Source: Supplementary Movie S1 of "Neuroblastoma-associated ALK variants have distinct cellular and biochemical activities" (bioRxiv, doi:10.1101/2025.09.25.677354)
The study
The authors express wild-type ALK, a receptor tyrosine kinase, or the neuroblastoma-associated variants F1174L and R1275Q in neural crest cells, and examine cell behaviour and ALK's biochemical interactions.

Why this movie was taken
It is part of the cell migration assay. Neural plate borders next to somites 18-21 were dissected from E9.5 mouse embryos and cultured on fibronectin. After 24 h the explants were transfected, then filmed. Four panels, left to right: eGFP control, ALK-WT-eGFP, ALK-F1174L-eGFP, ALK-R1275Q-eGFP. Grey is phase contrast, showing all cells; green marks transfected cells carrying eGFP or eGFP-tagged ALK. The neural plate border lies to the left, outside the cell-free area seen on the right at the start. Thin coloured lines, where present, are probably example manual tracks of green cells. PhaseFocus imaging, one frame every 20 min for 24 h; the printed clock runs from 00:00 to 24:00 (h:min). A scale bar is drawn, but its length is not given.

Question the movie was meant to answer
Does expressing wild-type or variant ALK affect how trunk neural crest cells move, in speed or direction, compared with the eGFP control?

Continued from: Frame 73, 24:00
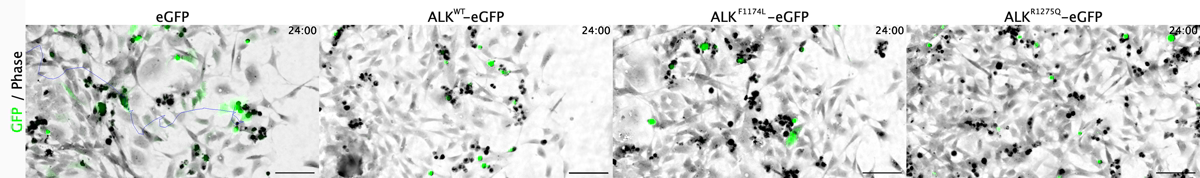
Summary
Trunk neural crest cells leave the explant as loosely interacting individuals. Each protrudes, grips fibronectin, moves its body and releases its rear, and slow rear release often produces pauses and jumps. At 00:00 all four cultures face almost bare fibronectin, and the fronts gain little until about 04:00, although inside the explant the tracked R1275Q cell already moves outward. By 06:00 the F1174L leader has broken free of a long rear fibre, then it turns along the margin. Control and ALK-WT cells also advance through 10:00. The tracked R1275Q cell, after sliding and curling along the margin, runs outward at 11:20–12:40. The tracked F1174L cell jumps at 13:40, makes a long outward run before 18:40, largely leaves the field by 21:00, then very probably returns by 24:00. The tracked ALK-WT cell escapes a dense mass around 15:40 and runs largely along the margin until it leaves. By 24:00 cells, mostly unlabelled, occupy nearly all of the control, F1174L and R1275Q fields, while ALK-WT keeps some open space. Wandering, polarised runs, stalls and rounding occur across the cultures.

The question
The movie answers this only partly. No construct abolishes outward movement. The four drawn tracks lean toward faster movement with ALK: in the window they share (14:40–19:00) the control cell covers about 0.4 scale-bar lengths per hour, against about 1.1 for ALK-WT, 1.1 for F1174L and 0.7 for R1275Q, and whole tracks keep that order (0.5, 1.2, 1.0, 0.7). Direction separates them less. Net distance is 0.5–0.6 of path length in all four, slightly highest in the control; the ALK cells make the more conspicuous detours, with ALK-WT running along the margin, R1275Q curling and F1174L tangling early and reversing late. This fits faster, less outward-directed movement, but it is one chosen cell per culture, and density, starting position and dark bodies around the control cell differ. I cannot establish an effect or rank the variants. That needs many tracked cells across replicate explants.

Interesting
1. The F1174L cell returned along its own fibre (21:00–24:00), and a labelled foot formed at the fibre's inner tip by 22:40. An old rear adhesion may have become a new front, helped by stored tension. I am fairly sure of the reversal, less so of the mechanism. In mouse cranial crest, ALK inhibition lowers GSK3 tyrosine phosphorylation, and GSK3 inhibition leaves active FAK in long extensions (PMC5859133), so altered adhesion turnover is a candidate; long fibres in control cells show it need not be ALK-specific. Live paxillin and actin reporters, with laser cutting of such fibres, would test it.

2. A flat patch in the ALK-WT culture contracted into a dense mass by 10:00, and the R1275Q interior thickened from 12:00, then drew into bands at 19:20 and flattened by 20:00. Cohesive islands may build tension and lose adhesion. Confidence is moderate for contraction, low for any ALK link. N-cadherin imaging, traction force microscopy and myosin inhibition across replicates would help.

3. Dark, rounded bodies cluster and shift as groups, and some seem to ride on crawling cells. Some label sits in them: the brightest R1275Q cell stays spherical as it drifts outward, and the early ALK-WT and F1174L follower signals lie in small bodies on larger cells, so movement of label is not always movement of an expressing cell. Most could be dying or transfection-stressed; a control cell that rounded, split and respread at 20:00–21:00 shows that some rounding is mitotic. Caspase and membrane-integrity dyes, a histone reporter and mock-transfected explants would separate these.

